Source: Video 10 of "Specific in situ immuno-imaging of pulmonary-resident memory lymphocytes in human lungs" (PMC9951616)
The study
The authors develop fibre-based endomicroscopy, combining fluorescence intensity and fluorescence lifetime imaging, to look for immune cells carrying tissue-residency markers in whole human donor lungs ventilated outside the body.

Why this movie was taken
It belongs to the tests in which fluorescent antibodies, FITC anti-CD69 (green) and PE-Dazzle anti-CD103 (red), are delivered in microdoses into the alveolar space through the imaging fibre, without washing. The green channel also picks up lung autofluorescence, including elastin of the alveolar walls. Four panels, left to right: green intensity, green lifetime, red intensity, red lifetime. Intensity bars run 10 to 120; lifetime bars run 0 to 5 (unit not printed, presumably ns), blue short, red long. Field about 350 µm; scale bar 100 µm. About 3 frames per second, recorded as successive 50-frame sequences; the printed clock appears to mark each sequence and goes from 13:48:59 to 13:49:57. Time since antibody delivery is not printed.

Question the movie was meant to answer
After antibody delivery, can labelled cells be told apart from lung tissue, and in which channels?

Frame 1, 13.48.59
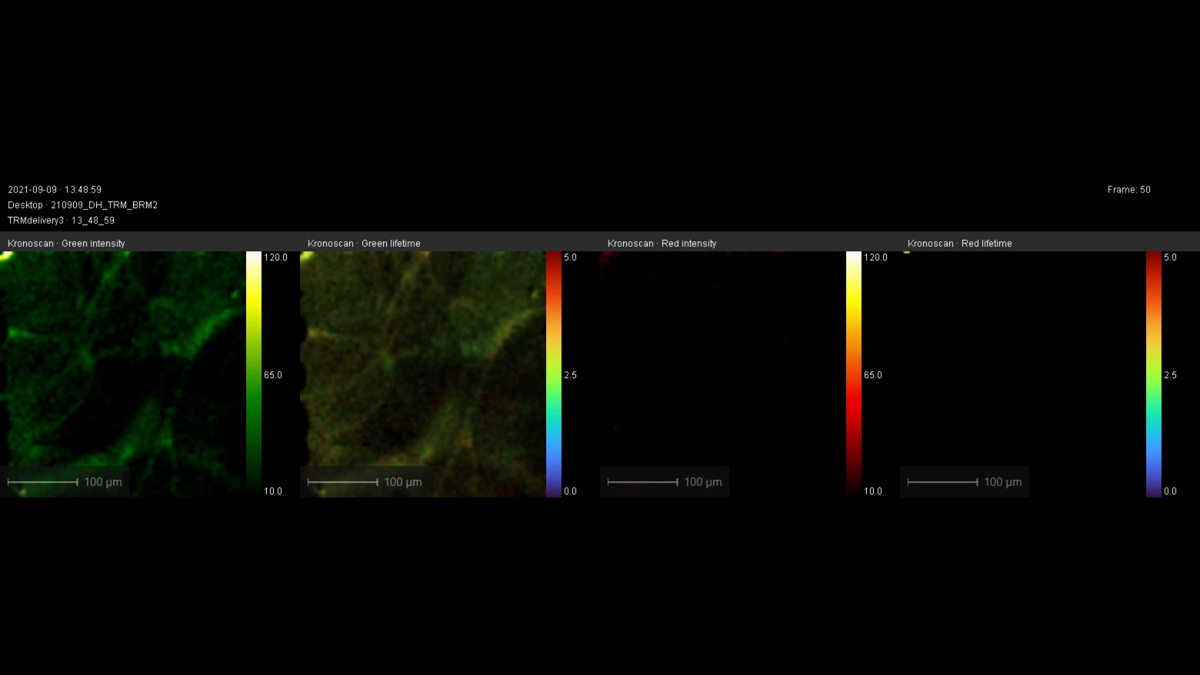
This is the distal gas-exchange tissue of a ventilated human donor lung, where thin alveolar walls reinforced with elastin stretch and recoil around the airspaces. Tissue-resident memory T cells are known to lodge in such walls. Their CD69 opposes S1PR1, the receptor that draws lymphocytes out of tissue, and their CD103, paired with β7 integrin, binds epithelial E-cadherin (PMC5879098). The experiment puts antibodies against both proteins into the airspace and asks whether cells that bind them stand out from the tissue's own fluorescence.

At this moment the tissue dominates. Elastin-rich strands converge on a junction and border darker areas, probably airspace, while a hazier signal between them may be wall seen face-on or unbound antibody. Most of this network reads about 2.5 to 3 in lifetime, close to the 3 ns reported for human lung autofluorescence (PMC6363193), and a little shorter along a thick strand where walls or fluorophores may differ. The CD103 channel is almost empty, so the walls contribute little there.

The one exception is a very bright body cut off at a corner of the field. Its lifetime matches the wall's, so folded tissue at the edge is as likely as a cell. Its weak CD103-channel signal counts for little, because that corner gives similar signal in the recording made before antibody delivery. No cell can yet be identified confidently as resident.

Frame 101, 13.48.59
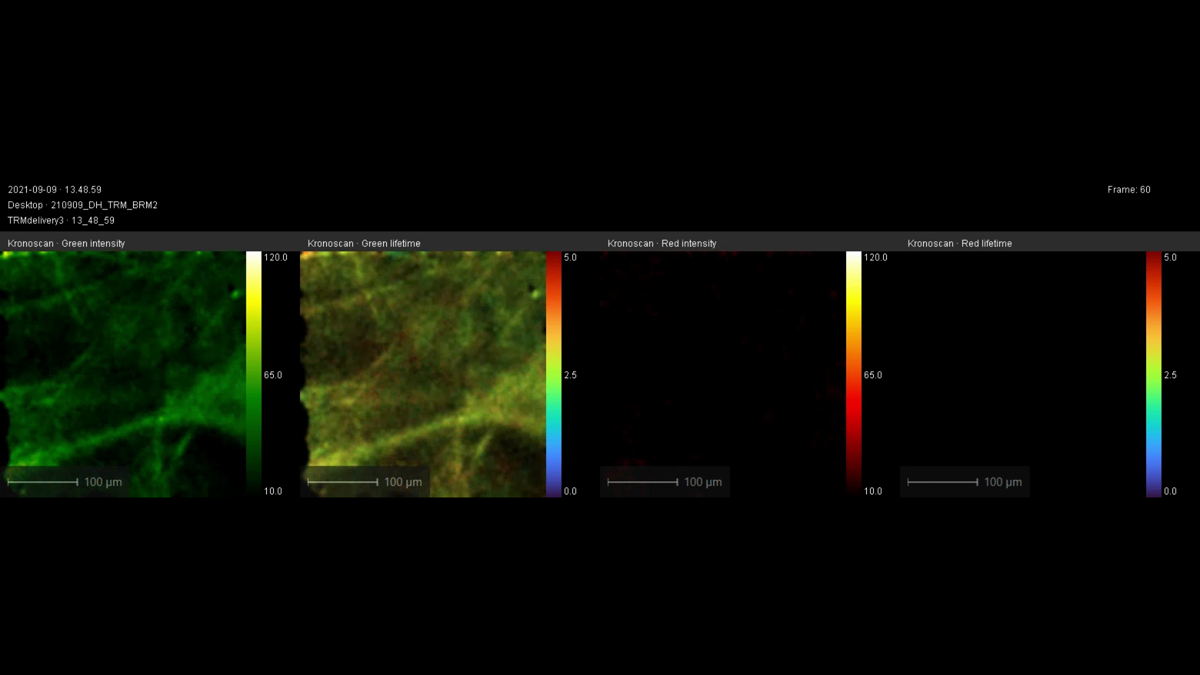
The alveolar walls slide and reshape against the fibre tip, so the field now samples a different stretch of wall. The earlier strand junction gives way over about two seconds to a thick arched band, which then nearly holds its place. Such a fast move and pause would fit a ventilator stroke or shifting of the fibre; the movie cannot separate them. The band borders a dark rounded area, probably an airspace or duct opening, with finer strands crossing it. Its near-absence from the CD103 channel and lifetime near 2.8 fit elastin-rich tissue rather than labelled cells. The lifetime panel looks brighter, but its hues change little, so this does not show new antibody binding.

The bright corner body disappears within about a second. Tissue sliding out of view would do this, but so would flicker at the scan corner, so its identity stays open. Brief, faint CD103-channel specks do not persist. The small bright spot near one edge stays fixed while tissue moves, and it sits in the same place in the pre-delivery recording, so it is a fibre artefact, not a cell.

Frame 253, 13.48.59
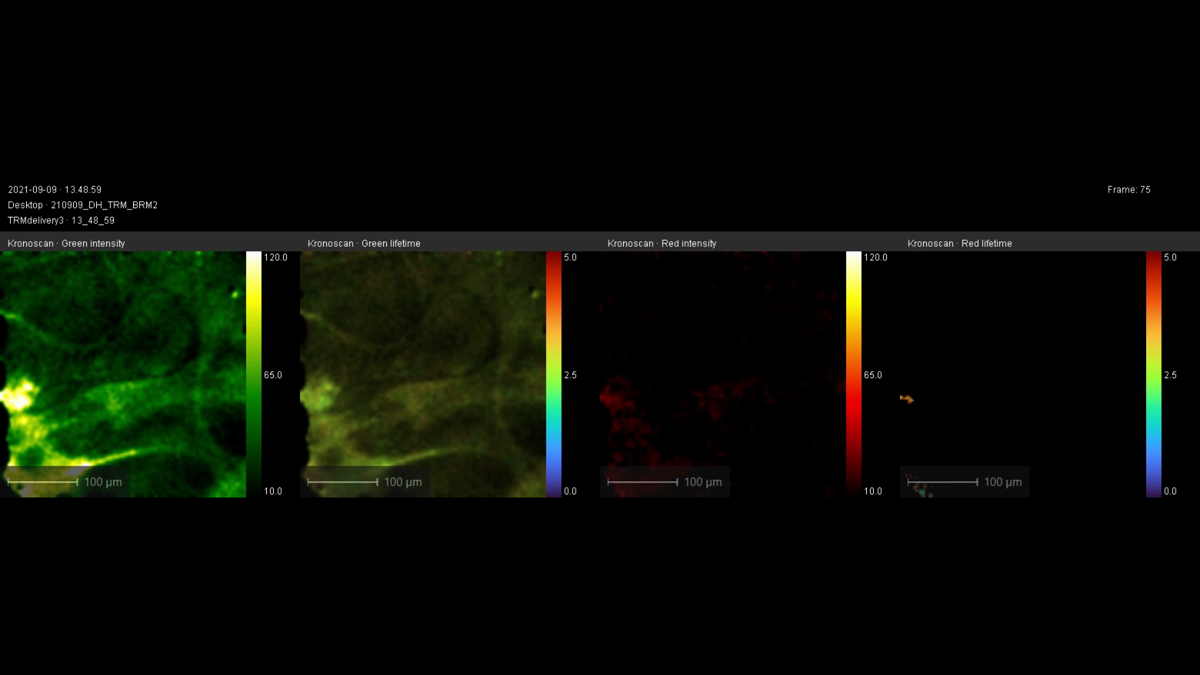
The wall keeps sliding against the fibre, slowly for about three seconds and then faster, and brings very bright material into view. Irregular clumps enter and brighten at one edge, while the arched band gives way to a broader, patchy sheet with a new bright strand. This takes a second or two, too quick for T cells to crawl in, so ventilator or fibre motion probably exposed it; antibody-rich fluid flowing along the wall could add to it.

The largest clump spans roughly 50 µm, several lymphocytes wide, so it is more likely a cell cluster, macrophages or pooled antibody than one resident T cell. Its lifetime looks only slightly shorter than the surrounding wall's, and faint CD103-channel signal covers the same region, which fits both antibodies together or broad autofluorescence.

More selective is a CD103-channel body at the opposite edge, lifetime about 3, with no obvious bright green counterpart. It stays at nearly the same place for about two seconds, then disappears as the wall speeds up: a candidate labelled cell, though a PE-Dazzle clump remains possible.

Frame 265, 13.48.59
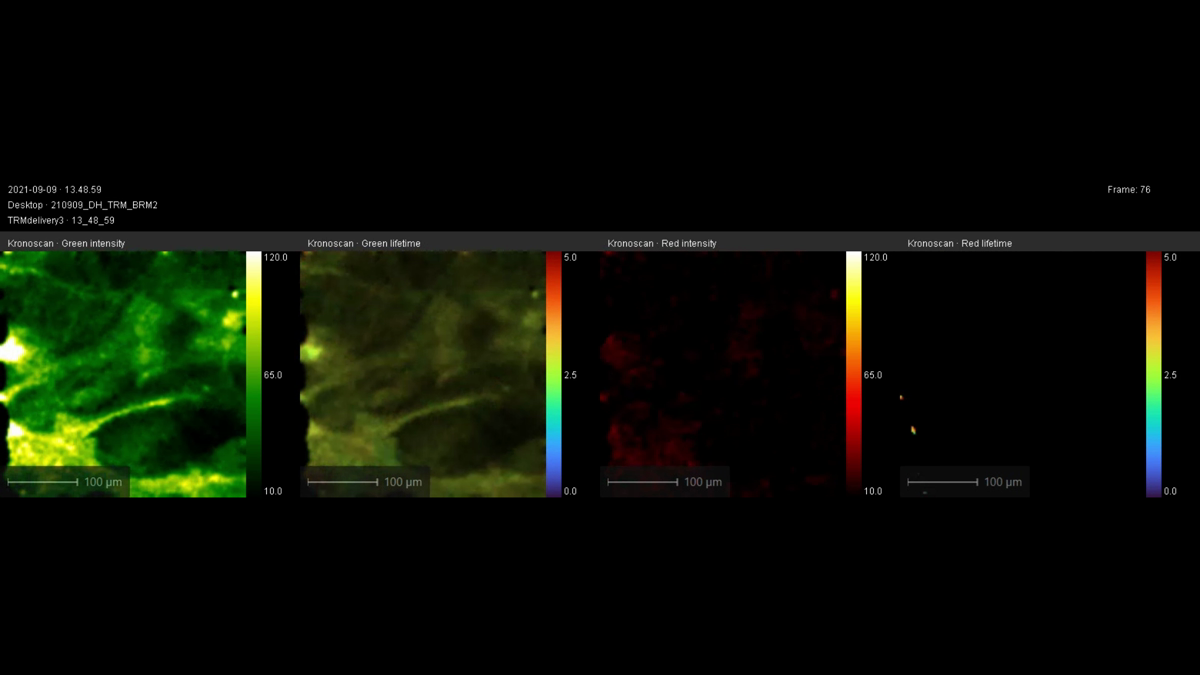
The wall makes its fastest shift yet, carrying strands and granular wall roughly 90 to 115 µm between neighbouring frames. The movement is not uniform: the bright clump travels only about 65 µm, along the field edge, while the strand moves further and also inward, so tissue between them may be stretching or unfolding, or two layers may be slipping past each other. A ventilator stroke or a fibre push could do this; cell crawling could not.

The strand now merges with a broad, granular sheet bordering a dark probable airspace, as a wall edge would where it turns face-on to the fibre. Its green lifetime resembles the rest of the wall, with only the clump looking slightly shorter, so elastin-rich tissue, perhaps coated with antibody, is more likely than a carpet of T cells.

Weak CD103-channel signal follows both the clump and the sheet, but gives only a few lifetime pixels. Broad autofluorescence, bleed-through or unwashed antibody would explain this better than resident cells, and no discrete labelled cell stands out.

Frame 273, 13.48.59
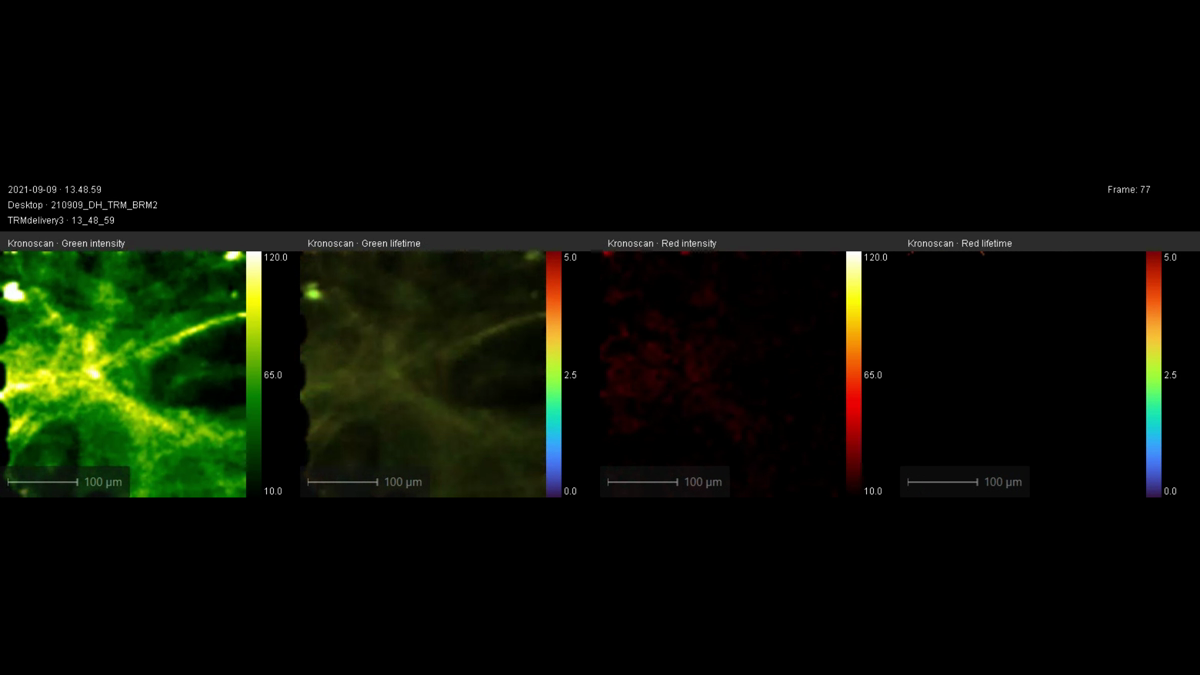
The alveolar wall moves again by roughly 80 µm in about a third of a second, and the bright clump and strand travel in nearly the same direction. Most of this step is therefore bulk sliding against the fibre, from ventilation or fibre motion, although the strand's steeper, longer course suggests some reshaping too. The slide exposes the rest of the granular sheet as a junction where several wall strands meet between dark, probable airspaces. That strengthens the reading of elastin-rich septa rather than a carpet of T cells, since elastic fibres are known to concentrate where walls meet and carry recoil.

The brightest point, about 15–20 µm across, sits at the junction but has no distinct lifetime or discrete CD103-channel partner, so overlapping fibres explain it better than a labelled cell. The clump still differs from the wall, with a somewhat shorter green lifetime. Its weak CD103-channel counterpart has faded, making dual-marker labelling less convincing but leaving FITC anti-CD69, antibody aggregate or an autofluorescent macrophage possible.

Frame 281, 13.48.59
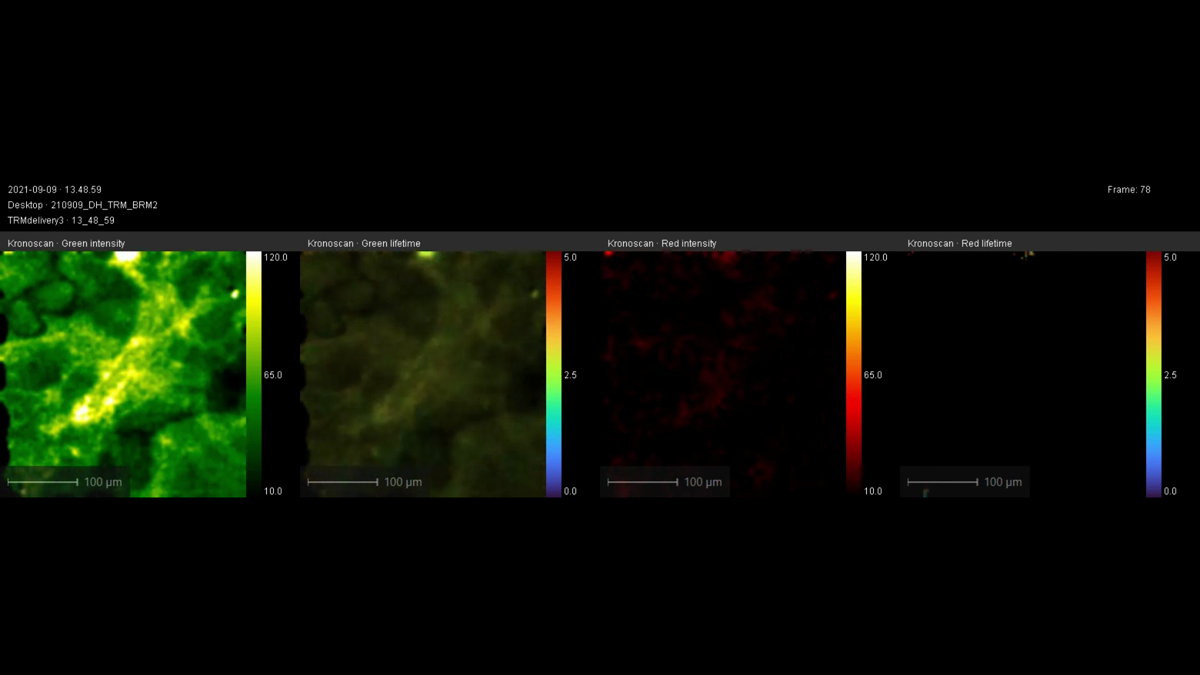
The alveolar tissue slides again, by roughly 150 µm in a third of a second if the bright clump is followed correctly. The clump and a neighbouring strand shift together, while walls that ran sideways now form a steep, nearly parallel pair. The tissue therefore probably turned or folded as it slid, under ventilation or fibre pressure.

The wall pair has the usual long green lifetime and only diffuse CD103-channel haze, so its beaded bright patches are better explained by overlapping elastin than by a row of T cells. Rounded, dark-rimmed bodies come into view beside it. At about 35–55 µm they are too large for lymphocytes and are probably small air pockets, bubbles or bulging wall. Similar rounded dark areas appear in the recording made before antibody delivery, so they need not come from the delivered fluid.

The clump is now cut off at the field edge, with a lifetime only slightly shorter than the wall's, and again coincides with a few CD103-channel lifetime pixels, so its earlier fading did not rule out dual signal. No lymphocyte-sized labelled cell stands out.

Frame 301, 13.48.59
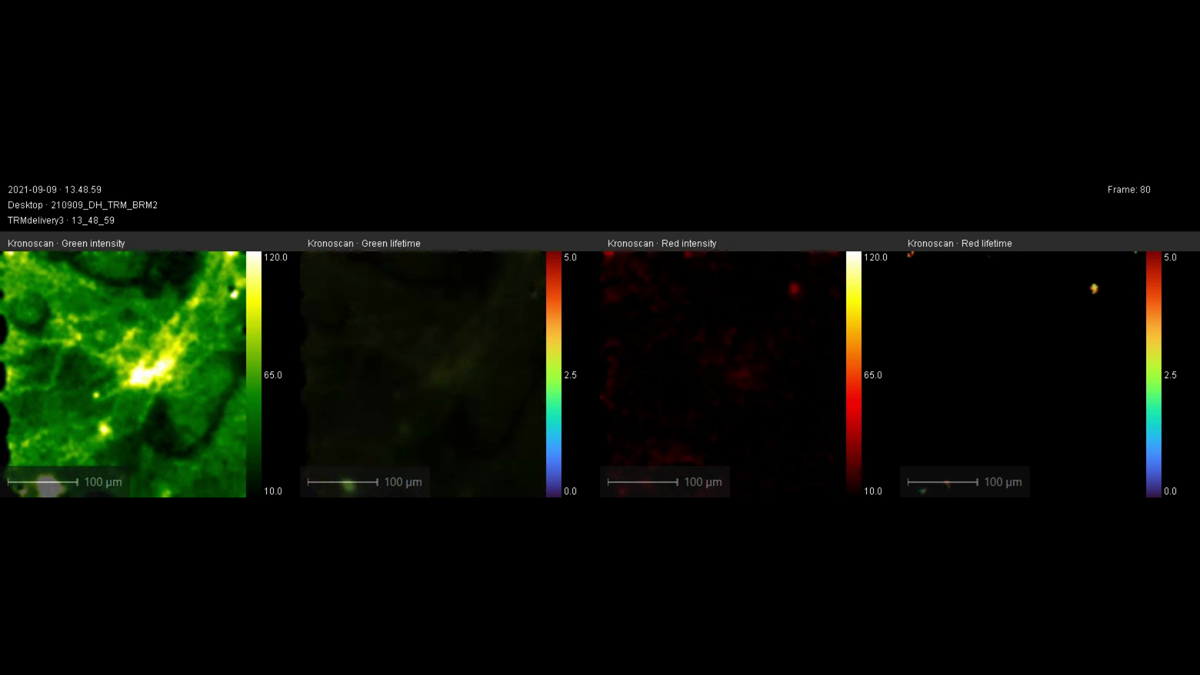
The alveolar wall keeps sliding but slows, from about 60 to 35 µm per step, and the parallel wall pair gathers into a shorter, brighter knot. Folding probably stacks more elastin in view, so the brightening need not mean CD69 labelling; its lifetime stays that of the wall.

The best CD103 candidate so far appears along the upper part of this strand. A faint speck becomes a compact body, about 10–15 µm across with a lifetime near 3.4, and moves the same way and nearly the same distance as the knot, so it travels with the tissue. It lacks a distinct green partner: a resident T cell whose CD69 is hidden by autofluorescence would fit, but so would a trapped PE-Dazzle clump.

A green-only spot near the knot, roughly lymphocyte-sized and shorter-lived at about 2.5, also moves with the wall.

A large, shorter-lived body enters at the opposite edge from the departing clump; the lifetime panel's overall dimming is probably display scaling.

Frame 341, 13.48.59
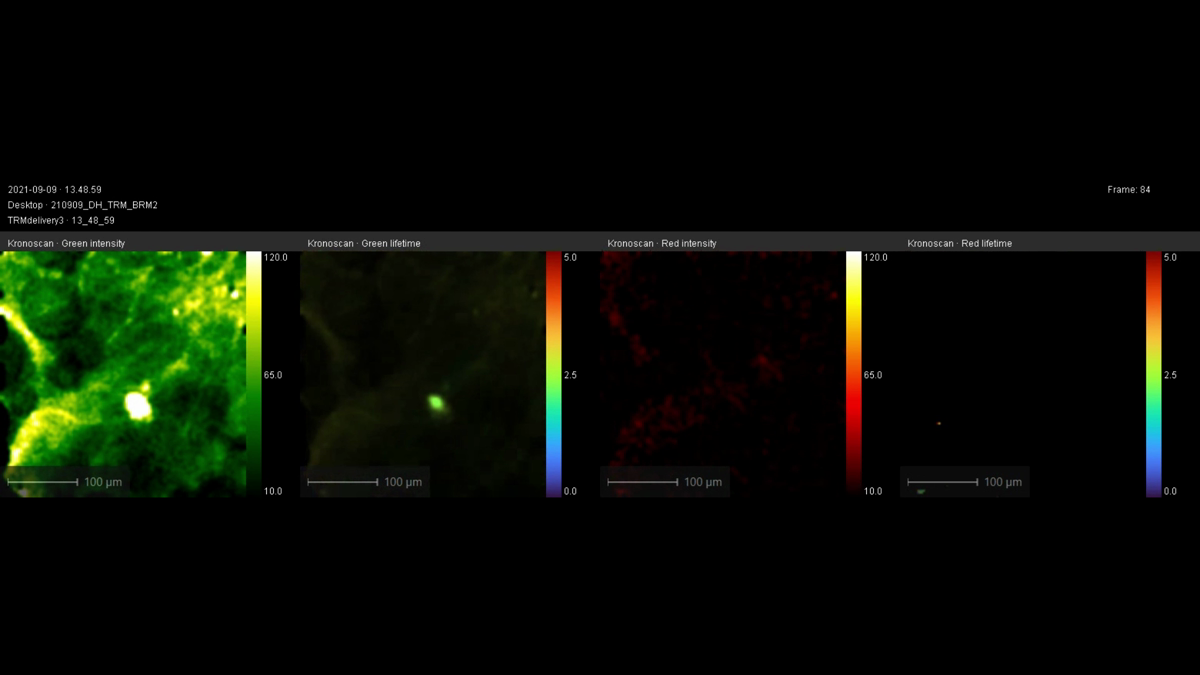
A large cell or cell-sized body now rides into view with the alveolar wall and is the clearest non-wall object so far. Once fully in view it moves about 30–35 µm per step in roughly the same direction as the nearby green-only spot, so ventilation or fibre motion carries it; it is not crawling. It stays compact, with a green lifetime near 2.4 against roughly 2.8 in the wall. Its saturated signal spans about 35 µm, with a smaller core of about 20 µm in the lifetime panel. That is too large for a resting lymphocyte and better fits a macrophage, known to be autofluorescent and able to engulf antibody, though a FITC antibody clump remains possible. A faint CD103-channel signal sits over it, weak enough for bleed-through or broad autofluorescence.

The earlier CD103 candidate fades as the tissue carries it toward the edge. Another compact body, lifetime a little above 3, flares near a green fleck but is faint again a frame later, so it remains weak evidence. Elsewhere, CD103-channel haze follows newly exposed septa curving around dark, probable airspaces, consistent with autofluorescence or unwashed antibody.

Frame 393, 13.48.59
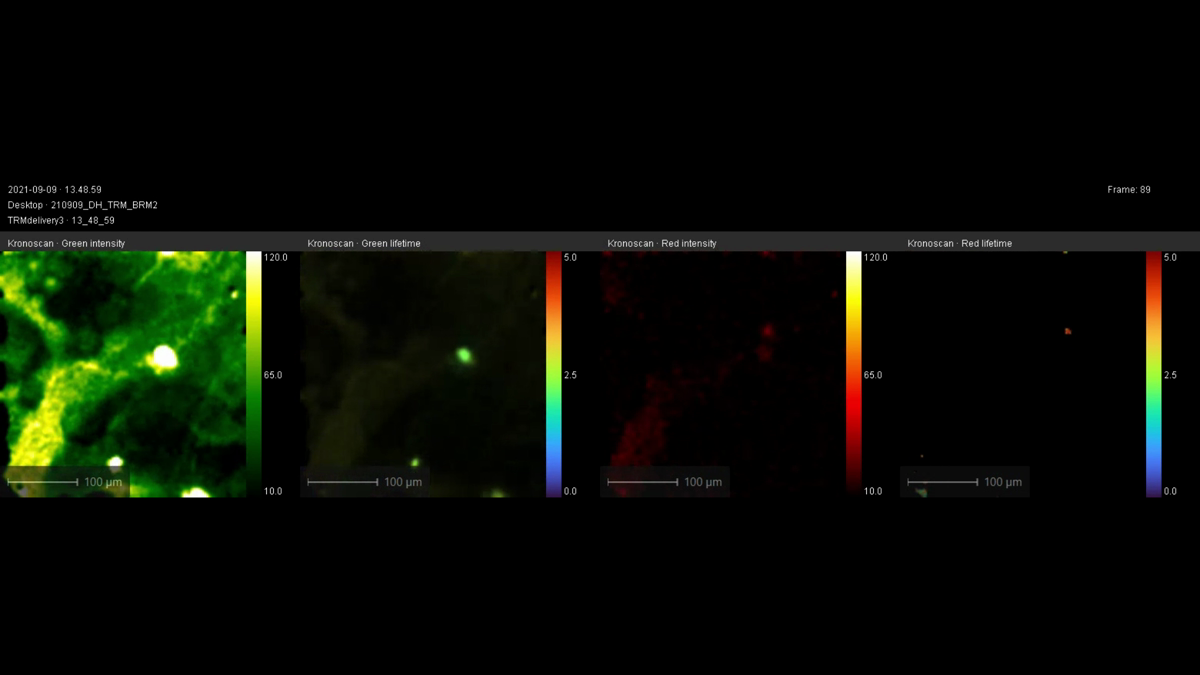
The alveolar wall is settling, and its bright passenger settles with it, from about 25 to 10 µm per step. The large body keeps nearly the same place beside the patchy wall and faint strand, so it is probably stuck to or trapped against the septum rather than floating in fluid. A small bump seems to switch sides, but rolling or overlap could explain that as well as a cell process.

Its faint CD103-channel signal persists, still weak enough for bleed-through or broad autofluorescence. Similarly short-lived bodies now ride in, one about 20 µm across, a typical alveolar macrophage size. Several such bodies favour macrophages, though FITC clumps remain possible.

A separate compact CD103-channel body, roughly 40 µm from the large one, persists for about a second and moves broadly with the tissue. Its intermittent lifetime reads about 3 to 4 and it has no distinct green partner, making it a better candidate than the earlier brief flares, but still not an identified T cell.

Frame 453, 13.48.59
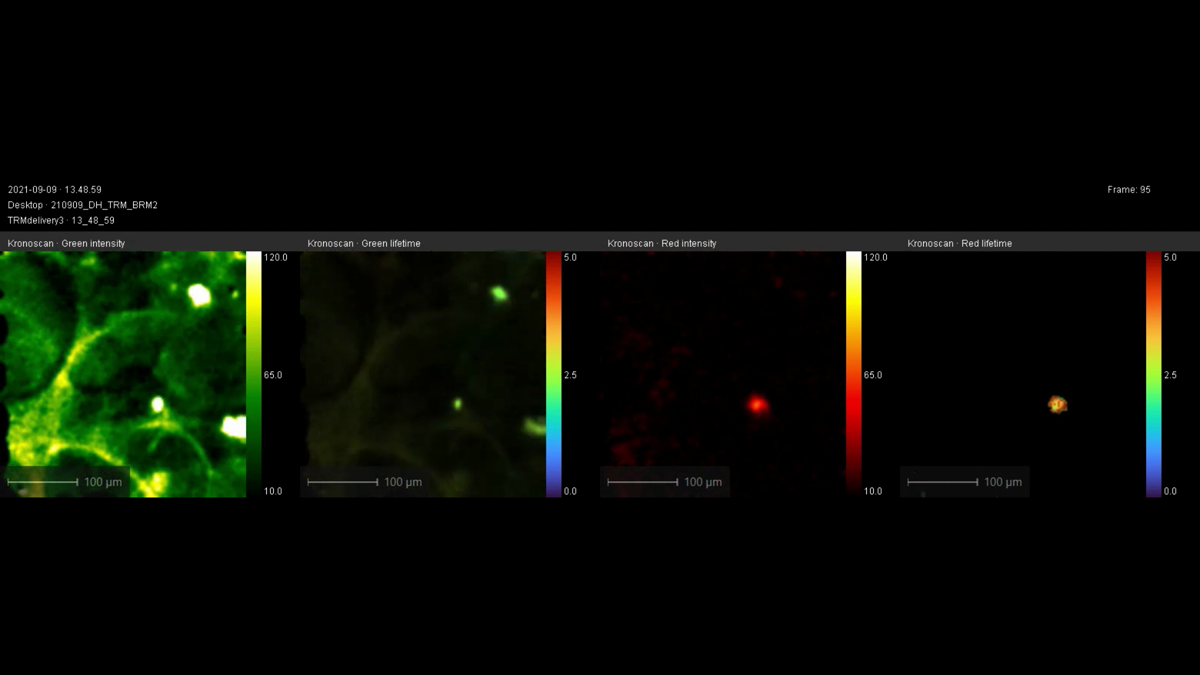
The strongest CD103-channel signal so far now lies directly over a roughly lymphocyte-to-macrophage-sized bright body beside a thin septum. The CD103-channel glow spans about 30 µm with a brighter core of about 20 µm, and its lifetime is near 3.5. Larger, saturated green bodies nearby show almost no such signal, so simple bleed-through is unlikely. This is not yet a dual-labelled cell, however: the CD103-channel body began some 50 µm away as a faint spot, and the two converged over about two seconds. They may sit on different tissue layers sliding over each other, with the CD103-channel body also coming into focus; a PE-Dazzle clump remains possible. Continued movement together would support one cell.

The earlier CD103-channel body is still there, riding about 30 µm from the large green body toward the field edge. It has now lasted well over two seconds without a green partner, so it is a second durable candidate.

The short-lived green bodies move together, about 15–20 µm per step, so they probably ride on one stretch of wall. The bump beside the largest separates as a speck, which weakens the cell-process reading. Meanwhile the broad septal sheet narrows into curved strands around dark, probable airspaces, as if the walls are unfolding or turning edge-on.

